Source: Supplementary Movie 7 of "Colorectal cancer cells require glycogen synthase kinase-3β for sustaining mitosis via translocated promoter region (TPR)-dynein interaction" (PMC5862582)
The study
The authors use human colorectal cancer cell lines to ask what the kinase GSK3β does during cell division, and whether it works with TPR (a nuclear pore protein that earlier work also placed at the spindle and centrosomes in mitosis) and the motor protein dynein. They block GSK3β with small-molecule inhibitors or siRNA.

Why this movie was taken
It is one of a set of live recordings of SW480 cells stably expressing GFP-TPR, under mock, inhibitor or siRNA treatment. Here the cell was treated with 25 µM SB-216763, a GSK3β inhibitor. Green is GFP-TPR, the only marker; there is no separate DNA, spindle or centrosome label. Single panel, laser-scanning confocal, 60X objective. The caption gives 16 h and 1 frame per 3 min, which we read as total duration and frame spacing. Imaging was done 24 and 48 h after treatment; which applies here is not stated. No clock or scale bar is noted.

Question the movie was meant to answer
How do GFP-TPR distribution and the cell's appearance and behaviour look over time under this inhibitor?

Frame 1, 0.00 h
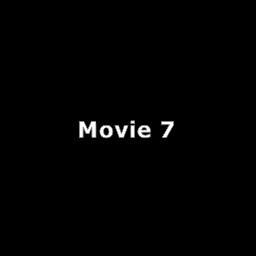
The system is a human colorectal cancer cell, SW480, carrying GFP-tagged TPR while its kinase GSK3β is inhibited with SB-216763. In interphase, TPR forms filaments on the nuclear face of the pore complex, the basket side, where it helps organise transport and the chromatin next to pores, so GFP-TPR normally outlines the nucleus. When a cell enters mitosis, pores disassemble and the envelope breaks down, freeing TPR into the cytoplasm; earlier work also places some at the spindle and centrosomes. There it could meet dynein, the minus-end-directed motor that helps focus spindle poles and position the spindle. As daughters form, TPR returns to the rebuilt envelopes. GSK3β phosphorylates microtubule-associated proteins, among many targets, and so could affect spindle assembly, chromosome alignment or the TPR–dynein partnership.

The experiment asks whether a cell with this kinase blocked still moves TPR through that cycle and divides normally. With TPR as the only marker, a lost or regained nuclear rim can report envelope breakdown and reassembly, but chromosomes and spindle poles can only be inferred.

This frame is the title card, so no cell is visible: its cell-cycle stage, TPR distribution and health are still unknown.

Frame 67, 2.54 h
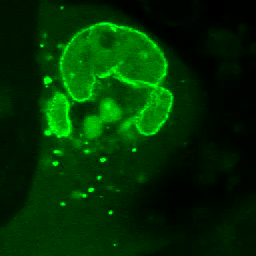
The cell enters view here, as the recording itself begins after the title card. It is in interphase, with sealed nuclear envelopes and TPR docked at their pores, but its nucleus is badly misshapen and divided. GFP-TPR draws a sharp rim around one large, kidney-shaped nucleus with a deep infolding, and around two smaller bodies flanking it, which could be separate nuclei or lobes joined outside this optical section. TPR also fills the nucleoplasm to about half the rim's brightness, except for a dark area that is probably a nucleolus.

Such nuclei commonly form when envelopes rebuild around scattered chromosome groups after faulty segregation, mitotic slippage or failed cytokinesis. That is a plausible history here, but no division has been seen, and envelope deformation in interphase is an alternative. Two rounded bodies in the hollow carry diffuse GFP-TPR without a clear rim: perhaps micronuclei with few pores, nuclear lobes cut near their surface, or protein accumulations. The bright cytoplasmic puncta are more likely TPR aggregates than annulate lamellae, since those cytoplasmic pore stacks are reported to lack TPR (PMC4671610). The mock-treated cell of this set has one oval nucleus with a much emptier interior, so this nucleus is unlike it, but one cell of each cannot pin the difference on GSK3β inhibition.

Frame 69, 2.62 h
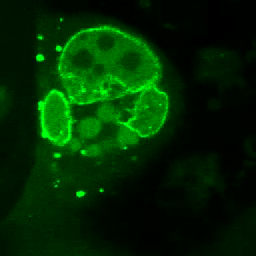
The cell remains in interphase, with its envelopes still closed and TPR still at the pores, but the side of the nuclei facing the hollow now looks strongly folded. Within about five minutes, the smooth cleft of the large nucleus gives way to a wrinkled network of TPR-lined membrane, and the right-hand body shows similar creases. At least three dark, probably nucleolar, areas are now clear where one was before, and more rimless bodies appear below. So many simultaneous changes suggest the focal plane or the nucleus has shifted in depth, so the kidney shape was probably one slice through a more complex, lobed nucleus.

Real folding may contribute: in other cells, dynein pulls creases into the envelope near centrosomes before breakdown. The persistent rims and probable nucleoli argue against breakdown having begun. The rounded bodies still lack rims despite the changed view, slightly favouring pore-poor micronuclei or protein accumulations over lobes cut near their surface.

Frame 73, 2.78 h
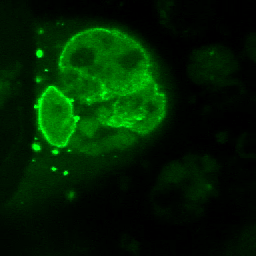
The cell stays in interphase, and its separate nuclear compartments keep their TPR-coated envelopes closed. Over about ten minutes the edges facing the hollow gradually change from crisp lines to speckled, creased sheets, most clearly on the right-hand body, as expected when an envelope lies nearly flat in the section and its pores are seen face-on. Two probable nucleoli fade while the two larger ones persist, and the left nucleus broadens into an angular outline. Together these changes fit a slow drift in depth or nuclear rolling better than remodelling, though some real folding cannot be excluded.

Envelope breakdown remains unlikely: the left nucleus keeps a sharp rim, the nucleoplasm still holds more TPR than the cytoplasm, and cytoplasmic TPR does not visibly rise. The small TPR-rich knobs on the left nucleus could be docked aggregates or tiny blebs. The rimless bodies blur into a band without gaining rims, so their identity remains open; my earlier leaning toward micronuclei or accumulations was weakly supported.

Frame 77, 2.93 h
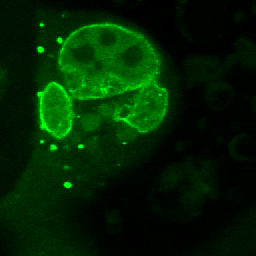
The cell stays in interphase, and its nuclei keep TPR-lined envelopes around TPR-filled nucleoplasm. Most of the change arrives in one step of a few minutes and then nearly stops. Nuclei, cytoplasmic puncta and neighbouring cells all alter together, which points to a new optical depth rather than remodelling. The faded nucleoli return, supporting that earlier reading.

At this level the large nucleus closes over its left cleft with a smooth lower border, and the right body shows a sharp rim where TPR had looked creased. Those creases were thus probably envelope cut nearly tangentially. Real infoldings seem to remain: speckled TPR lines cross the large nucleus's lower part, and a TPR-lined dark pocket at the right body's tip could be a cytoplasm-filled channel cut across.

One knob on the left nucleus shrinks to a dot just off the rim, perhaps an adjacent aggregate rather than a bleb. The rimless bodies separate again but still lack rims, so their identity remains open.

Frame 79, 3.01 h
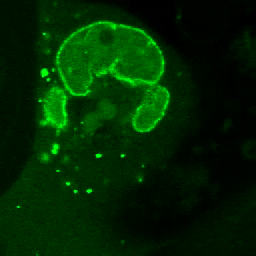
The cell remains in interphase, and its kidney-shaped nucleus reappears as two lobes around a deep hollow. Over two successive frames the speckled TPR across its lower part retracts into the hollow's edge, while two of the three large probable nucleoli fade and the puncta and neighbouring cells also change. A further shift in depth explains this better than a nucleus indenting within minutes. I should therefore correct the last note: those speckled lines were probably the hollow's sloping wall, not separate infoldings. A short TPR-lined spur from its apex into the nucleus remains a candidate fold.

The left nucleus loses its sharp outer rim and becomes grainy, as expected for a section near its cap. Its inner rim and TPR-rich interior persist, arguing against breakdown. The right body's pocket gives way to a smooth lobe set off by a TPR-lined band, probably a fold. The two central rimless bodies still gain no rim, making well-pored nuclear lobes less likely.

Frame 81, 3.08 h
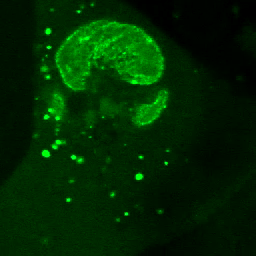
The cell is still in interphase, with TPR held on closed envelopes. The section moves in two steps of two to three minutes each. In the first, TPR spots gather at the hollow's apex and the left nucleus loses more of its rim, while the large nucleus keeps its own; in the second, all three nuclei turn grainy, the flanking two shrink in outline, the remaining nucleolus disappears and a different set of cytoplasmic puncta comes into view. This fits a section moving toward the nuclear caps, where the envelope lies flat and TPR-bearing pores appear face-on as speckles. Breakdown could also roughen the rim, but TPR stays confined to the nuclei and does not visibly rise in the cytoplasm.

The cap of the large nucleus is not smooth: TPR-rich streaks fan from the hollow across it, probably shallow wrinkles, and small dark gaps beside the hollow may be cytoplasm-filled dips or patches without pores. Three discrete puncta beside the left nucleus favour adjacent aggregates over blebs for its knobs. The central rimless bodies show no comparable pore speckle, further weakening the case for well-pored lobes.

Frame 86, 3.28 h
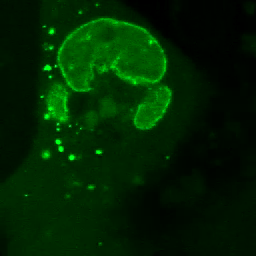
The cell remains in interphase, and its nuclear architecture is essentially stable. The large nucleus's envelope sharpens into a continuous TPR rim, turns grainy again about five minutes later with almost the same streaks fanning from the hollow, then sharpens once more. An envelope that was breaking down would not recover and repeat this pattern within minutes, so the alternation is the section moving between the cap and a deeper level. The recurring streaks are therefore probably lasting wrinkles.

The gaps beside the hollow now look more like cytoplasm-filled dips than pore-free patches: at intermediate depths a TPR-lined ring surrounds a dark centre there, and deeper it gives way to a short spur, as expected for a narrow infolding. The right body's TPR-lined band also returns, supporting a fold. Several large puncta reappear in nearly the same places, suggesting fairly immobile aggregates rather than actively transported cargo. The central bodies stay rimless at every level.

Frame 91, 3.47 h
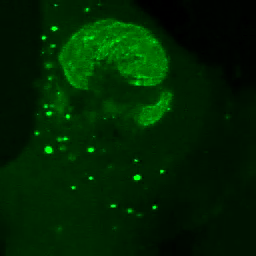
The cell stays in interphase, with TPR held on closed envelopes and no sign of mitotic entry. For about nine minutes the nuclei barely change: the rim, the TPR-lined ring at the hollow's apex and the right body's outline all persist. One step of two to three minutes then brings back the grainy cap with its fanning streaks, as expected from another depth jump. This supports lasting wrinkles, although the sheared parallel bands along the right lobe's lower edge are probably displacement during scanning, not folds.

The left nucleus fades to a haze while the large one keeps nearly its full width, so the left probably does not reach this level. Discrete puncta remain where its knobs sat, favouring adjacent aggregates over blebs.

While the nuclei hold steady, puncta near the left nucleus keep their places, but some farther out brighten or appear briefly. Aggregates there may therefore move, which qualifies my earlier suggestion of general immobility.

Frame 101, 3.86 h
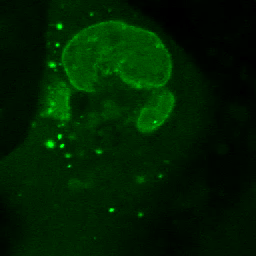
The cell remains in interphase, holding its TPR-coated envelopes closed with no sign of mitotic entry. The grainy cap gives way in one early step to a continuous rim on the large nucleus, and the left nucleus returns. This supports the view that it had only fallen below the section. For about 20 minutes afterwards the nuclei hardly change, and the cluster of TPR spots and dark gaps at the hollow's apex persists, as expected for a stable infolding. The last frame is noisier throughout, so its grain does not indicate rim loss.

The right body slowly broadens, probably through gradual depth drift, and shows one or two compact TPR spots inside its outline. These could be intranuclear aggregates, fold tips or aggregates lying against the envelope.

Aggregates overlap the left nucleus's ragged outer side, while its inner edge is straight beside a dark, TPR-poor area, perhaps a vacuole or crowded organelles pressing on it. The central bodies remain rimless.

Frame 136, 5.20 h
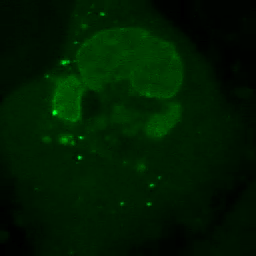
The cell is still in interphase after another 80 minutes, and all three nuclei keep their arrangement and TPR-rich interiors. The large nucleus's streaks come and go several times, appearing clearly around 4.3, 4.4 and 4.9 h, and are faint at the end, while its rim and the right body's weaken. Cytoplasmic TPR does not rise, so repeated depth changes, with some bleaching, explain this better than envelope breakdown.

The left nucleus resolves into a closed, TPR-lined compartment with one aggregate at its outer corner, so most of its raggedness came from section level and overlapping aggregates. It had also shown a clear rim about 50 minutes ago, when the large nucleus was sharp too; the nuclei have therefore probably tilted or shifted relative to one another.

Beside the left nucleus, the dark, vacuole-like area persists and the aggregates largely hold station, while those deeper in the cytoplasm rearrange. The cell margin below the weakly TPR-positive neighbour on that side gradually spreads outward, suggesting slow reshaping, though depth may contribute. Mitotic rounding is not established.

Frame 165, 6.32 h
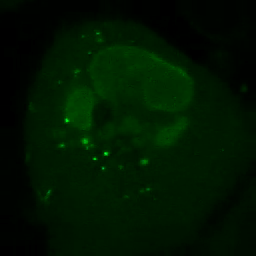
The interphase cell is losing contact with a neighbour and reshaping. The weakly TPR-positive cell that abutted its upper-left side withdraws from about 5.5 h and has almost left view by 6.3 h, opening a gap, while the tracked cell's left and upper edges pull in and its concave contact side becomes convex. The left margin's outward spread has reversed, so it was not lasting. Nuclei, vacuole-like area and the aggregate at the left nucleus's corner shift together toward the lower right while the boundary with the lower-right neighbour barely moves, suggesting cell movement rather than stage drift. Loss of cell–cell adhesion or actomyosin contraction could drive the retraction. Short, persistent TPR streaks near the retracting lower-left edge may be stretched aggregates or folded margin.

The large nucleus's upper-right side progressively flattens beneath the nearby cell edge and gains a brighter TPR line. Because the flattening persists as the section alternates between depths, it is probably real deformation, perhaps from cortical pressure; pores viewed along a steeper wall could explain the line.

Nuclear TPR signal weakens overall, perhaps through bleaching or depth, but closed outlines and TPR-rich interiors argue against envelope breakdown. The margin's retraction alone does not establish mitotic rounding.

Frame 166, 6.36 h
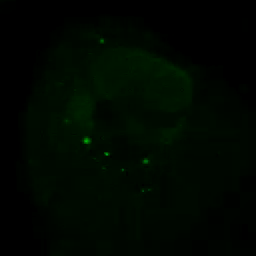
The cell is most likely still in interphase, with its nuclear compartments intact. Nuclei, cytoplasm and cell margin all dim together within one step of two to three minutes, too abruptly for TPR turnover and too uniformly for its redistribution. Envelope breakdown would release nuclear TPR into the cytoplasm, yet the faint nuclei stay TPR-richer than their surroundings, in the same places and with similar outlines. A drop in excitation or detection, probably with a depth change, explains this better, and the weakened rims cannot be read as pore disassembly.

The aggregates respond unequally: a few below the nuclei stay bright, while the one at the left nucleus's corner and the streaks at the lower-left margin nearly vanish. They probably lie at different depths, so this does not show that they dissolved. The large nucleus keeps its flattened upper-right side, modestly supporting real deformation. Rounding remains unestablished, since the cell margin is now barely visible.

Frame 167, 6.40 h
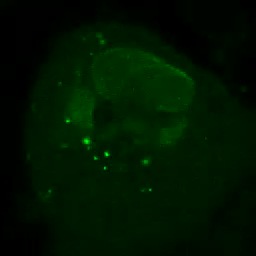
The cell is still in interphase with its envelopes closed, and the dimming of the last note has reversed within one step of two to three minutes. All three nuclei regain their TPR-rich interiors with the same outlines. The large nucleus again shows a rim, strongest along its flattened upper-right side. In other cells, new pores take much longer than this to assemble in interphase, and even post-mitotic envelopes need several minutes, so such a fast, whole-cell recovery supports a temporary drop in excitation or detection, or a focus shift, over pore disassembly.

The aggregates at the left nucleus's corner and the lower-left margin return in nearly the same places, so they had not dissolved. One small punctum below the nuclei fades as others brighten, so depth probably changed too. The cell margin is visible again and still broad below the nuclei, giving no clear sign of mitotic rounding. The central bodies reappear as rimless haze.

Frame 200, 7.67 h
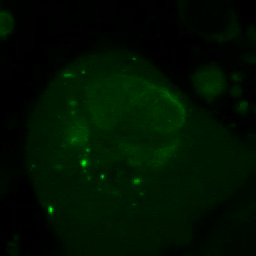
The cell remains in interphase, still multinuclear and without mitotic entry. At about 7.0 h the large nucleus had a nearly complete TPR rim and the left nucleus a closed oval outline, so the later haze is better explained by a different section than by breakdown. The large aggregate below the left nucleus vanishes and returns on the same schedule, supporting this.

The nuclei and upper cell edge move downward together, by roughly a seventh of the large nucleus's length, until about 7.1 h, and then nearly stop, keeping a similar gap. The neighbour beyond the upper edge and the boundary with the lower-right neighbour shift far less, so this is mainly movement of the tracked cell, with at most a little field drift. The cell's upper-right edge straightens, but the body stays broad, so it has not yet rounded as for mitosis.

The large nucleus's flattened side becomes a bowed, TPR-bright line around its right end, with fainter streaks inside, perhaps renewed folding or a tilted section. A rounded TPR-positive body with small satellites appears outside the cell; it could be a rounded neighbour with blebs, or apoptotic fragments, and its origin was not seen.

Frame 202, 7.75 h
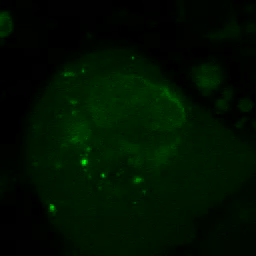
The cell remains in interphase with its nuclear envelopes closed and shows no mitotic entry. Nuclei, cytoplasm, aggregates and the outside bodies all dim together at 7.71 h and recover in the next frame. As at 6.36 h, this fits a lapse in excitation or detection, not TPR loss. The main aggregates return in nearly the same places, so the section inside the cell has probably changed little.

The large nucleus's bowed, TPR-bright upper-right side now looks kinked, with a small notch, and its fainter inner streaks have faded. The envelope there may be buckling under the nearby cell edge, but a small tilt or depth change could also do this. Its persistent TPR argues against breakdown.

Outside the cell, the rounded body shifts several times farther than the aggregates and its satellites rearrange, as expected of loosely attached cells, blebs or debris.

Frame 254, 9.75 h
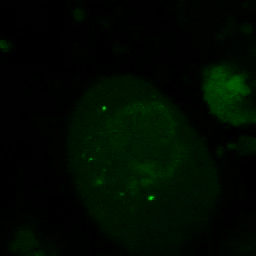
The cell is rounding up: its left margin barely moves until about 8.3 h, pulls in fastest over the next half hour and then more slowly, while its right-hand corner retracts, leaving a smooth oval about a third narrower and little more than half as large in section. Because both sides converge while much the same set of aggregates stays in view, this is real shape change, probably loss of adhesion with cortical contraction. In other cells mitotic rounding usually takes tens of minutes, so slow detachment, stress or very slow mitotic entry are all possible.

GFP-TPR contrast at the nuclei falls gradually. The large nucleus's bright, kinked side smooths into a rounder arc by 8.75 h, becomes speckled, and is now a faint band; the left nucleus is lost from view. Below it, a contorted TPR-rich band brightens from about 8.9 h, probably the right body and its surroundings folded or brought into section as the cell narrows. A taller, rounding cell would carry its nuclei through the section, and bleaching may add to the fading. Early envelope breakdown is now harder to exclude, but the lingering arc and band and the lack of a cytoplasmic rise argue against complete release.

Outside, a large, bright, rimless GFP-positive body appears, perhaps a detached or dying neighbour.

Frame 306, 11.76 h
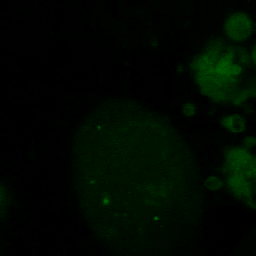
The cell keeps contracting without dividing. Its right side draws in fastest before about 10.4 h, then slows, narrowing the body modestly, while the upper edge and the aggregates move downward together, as in whole-cell displacement. After four hours of reshaping it is an oval with no furrow or pole-like TPR, so slow detachment or stress seems likelier than ordinary mitotic rounding, though delayed mitotic entry is not excluded.

The large nucleus still carries TPR on an envelope: its faint arc gives way to grainy, two-lobed patches around 10.1 and 10.8 h and then returns, the same alternation between cap and deeper section seen when it was bright. That argues against envelope breakdown, which in the mock-treated cell of this set erased the rim within about ten minutes. The arc nevertheless fades overall to a trace. The mock movie's non-dividing cells also fade severalfold, so bleaching is the simplest contributor, with nuclei leaving the section or some TPR loss added. The outside body stays bright, but it arrived late and may bleach differently. Patches below the nucleus and the main aggregates persist.

Outside, rounded, rimless bodies accumulate and rearrange, some ring-like with dark centres, probably blebs or remains of dying neighbours. The tracked cell shows no blebbing or fragmentation.

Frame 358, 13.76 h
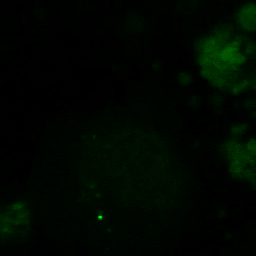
The tracked cell stops contracting and appears to spread again, still without dividing: no furrow, paired daughters or pole-like TPR appears. Grainy nuclear lobes flash back once at about 11.9 h, so TPR was still on an envelope then; afterwards the nuclear signal is too weak to confirm the cell-cycle stage. The oval body barely changes until about 12.4 h, then dims and loses its crisp margin.

From about 12.9 h a thin TPR-poor sheet grows out from the oval, first to its left and then in a lobe at its upper right. Its left edge advances progressively, by 13.8 h reaching about a third of the oval's width beyond it. The ground there had been empty for hours before, and the same main aggregates stay in view while the edge moves, so renewed spreading of the cell's periphery over the substrate is the best explanation; slow drift of the section toward the substrate may add to it. The central haze, narrower and rounded, has no rim, so it cannot be called a nucleus. Respreading without division would fit recovery from stress or detachment; it could also follow mitotic slippage, but no rim loss into the cytoplasm was seen to support that.

Aggregates drift slowly downward together. Small outside bodies, some ring-like, come and go, probably loose blebs or debris; the tracked cell itself does not visibly fragment.

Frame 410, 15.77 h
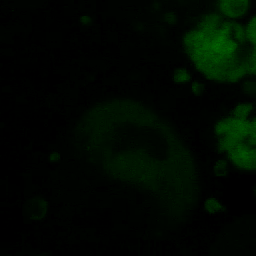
The tracked cell goes on spreading and then comes into view at a different level, without a visible division. Its thin peripheral sheet widens until about 15.0 h, while the central haze shrinks to a grainy, rounded patch and the aggregates fade; all but one are gone by about 14.6 h and the last soon after. Between about 14.8 and 15.1 h a smooth, rimless GFP-TPR crescent brightens around a dark hollow. Sheet and crescent are briefly visible together; then the sheet fades, loose bodies appear where it had lain, and the crescent changes little. This fits a section moving from near the substrate up into the thicker cell body, so the aggregates need not have dissolved and the sheet need not have retracted.

The hollow excludes TPR and could be a vacuole, a gap between raised lobes or a TPR-poor nucleus. Chromatin excluding TPR after envelope breakdown is also possible, so I cannot call the cell interphase; without a DNA marker the hollow stays unidentified. The diffuse inner lobe has no rim to prove it nuclear. No furrow, paired daughters or pole-like foci are seen.

The cell's continuous outline gives no clear sign of fragmentation, unlike the ragged outside bodies, probably dying neighbours. The mock-treated cell of this set does divide, but one cell of each cannot attribute this cell's failure to GSK3β inhibition.

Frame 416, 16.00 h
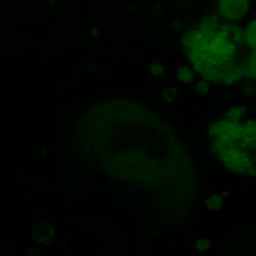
The tracked cell holds steady to the end of the recording. Its GFP-TPR crescent, inner lobe and TPR-poor hollow keep their shapes for these 14 minutes, with no furrow, pole-like foci or returning nuclear rim. The nearly one hour that the hollow has lasted does not by itself exclude mitosis: in HeLa cells chromosomes separate about half an hour after envelope breakdown (PMC1976608), but the mock-treated cell of this set stays rimless for about two hours before its daughter rims appear. There, however, the TPR-free zone is a narrow bar that shifts before two daughters form, unlike this broad, stable hollow. A cell under the other GSK3 inhibitor also ends up with a crescent around a rimless hollow that had lain beside TPR-lined nuclei from the outset. A vacuole is therefore the leading guess, with a gap between lobes, a TPR-poor nucleus or an arrested mitosis still possible without a DNA marker.

The small outside bodies change position from frame to frame, some ring-like, as expected of loose vesicles or debris carried by the medium. None visibly buds from the tracked cell. The ragged neighbour edges slightly toward it but keeps its form.

Overall, this cell began multinuclear with TPR-lined envelopes and showed no division in any recorded frame, which run from 2.54 to 16.00 h. Its late loss of rims is inseparable from depth changes and bleaching.

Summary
TPR sits on the nuclear-basket side of pores, so GFP-TPR outlines interphase envelopes; entry into mitosis would normally release it. The title card fills the time before 2.54 h, when the cell first appears. At 2.54–3.47 h this SW480 cell is in interphase, with TPR lining a large, infolded nucleus and two smaller nuclear bodies, which could be separate nuclei or connected lobes. Rims that turn grainy and then sharpen within minutes reflect depth changes, not envelope breakdown. By 5.20 h rims weaken, but nuclei stay TPR-rich. From about 5.5 h a contacting neighbour withdraws, the cell margin draws in and the cell shifts, and the large nucleus's side near the cell edge flattens, then bows, probably from deformation. From about 8.3 to 10.4 h the cell contracts to an oval about a third narrower, then nearly stops; TPR contrast at the nuclei fades to a trace, though grainy nuclear lobes still reappear as late as 11.9 h. From about 12.9 to 15.0 h a thin sheet advances from the oval, best explained by respreading. From about 15.1 to 16.00 h a rimless crescent surrounds a TPR-poor hollow, probably at a higher section. No division is seen; bodies resembling dying neighbours accumulate outside.

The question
The movie answers partly. Under SB-216763, GFP-TPR can still occupy envelopes, nucleoplasm and cytoplasmic puncta, in a cell with multiple or multilobed nuclei (clearest at 3.01 h; 5.20 h supports this). The cell contracts (about 8.3–10.4 h), later seems to respread (12.9–15.0 h), and its nuclear signal fades, ending as a rimless crescent (16.00 h). No furrow, paired daughters or pole-like TPR appears, so this recording cannot show TPR at mitotic spindles or centrosomes, or its partnership with dynein. The mock-treated cell of the set has one oval nucleus, loses its TPR rim within about ten minutes and forms two rimmed daughters about two hours later. The cells under the other inhibitor and GSK3β siRNA also start with several nuclear compartments, and the other-inhibitor cell shows no division in the frames compared. This agreement makes a link to GSK3β plausible, but each movie shows one or two chosen cells, and the abnormal nuclei were present from the first cell frame. Depth changes and bleaching, also evident in the mock movie, confound the late loss.

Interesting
1. The nuclei are multiple or deeply lobed. Earlier failed segregation or cytokinesis could explain this, as could interphase deformation; in other cells GSK3 inhibitors leave chromosomes misaligned (PMC1976608). The abnormal shape is certain, its origin is not. Test: follow H2B-labelled cells in z-stacks from before drug addition, beside mock cells.

2. TPR forms bright cytoplasmic puncta, some holding station beside the left nucleus for hours. Aggregates of overexpressed protein are likelier than annulate lamellae, which are reported to lack TPR (PMC4671610). Persistence is fairly certain, identity unknown. Test: stain other nucleoporins and endogenous TPR in untagged cells, with correlative electron microscopy.

3. A TPR-poor area lies beside the left nucleus at 5.20 h, and a larger hollow appears late. Both could be vacuoles: SW480 cells take up fluid by macropinocytosis constitutively and GSK3 inhibition increases it in other cells (PMC11139033), and the other-inhibitor cell holds a similar rimless hollow. This is still a low-confidence guess, since a gap between lobes, a TPR-poor nucleus or chromatin could explain the late hollow, and the two areas may be unrelated. Test: fluorescent dextran, a lysosome dye and a DNA label in z-stacks, with and without inhibitor.

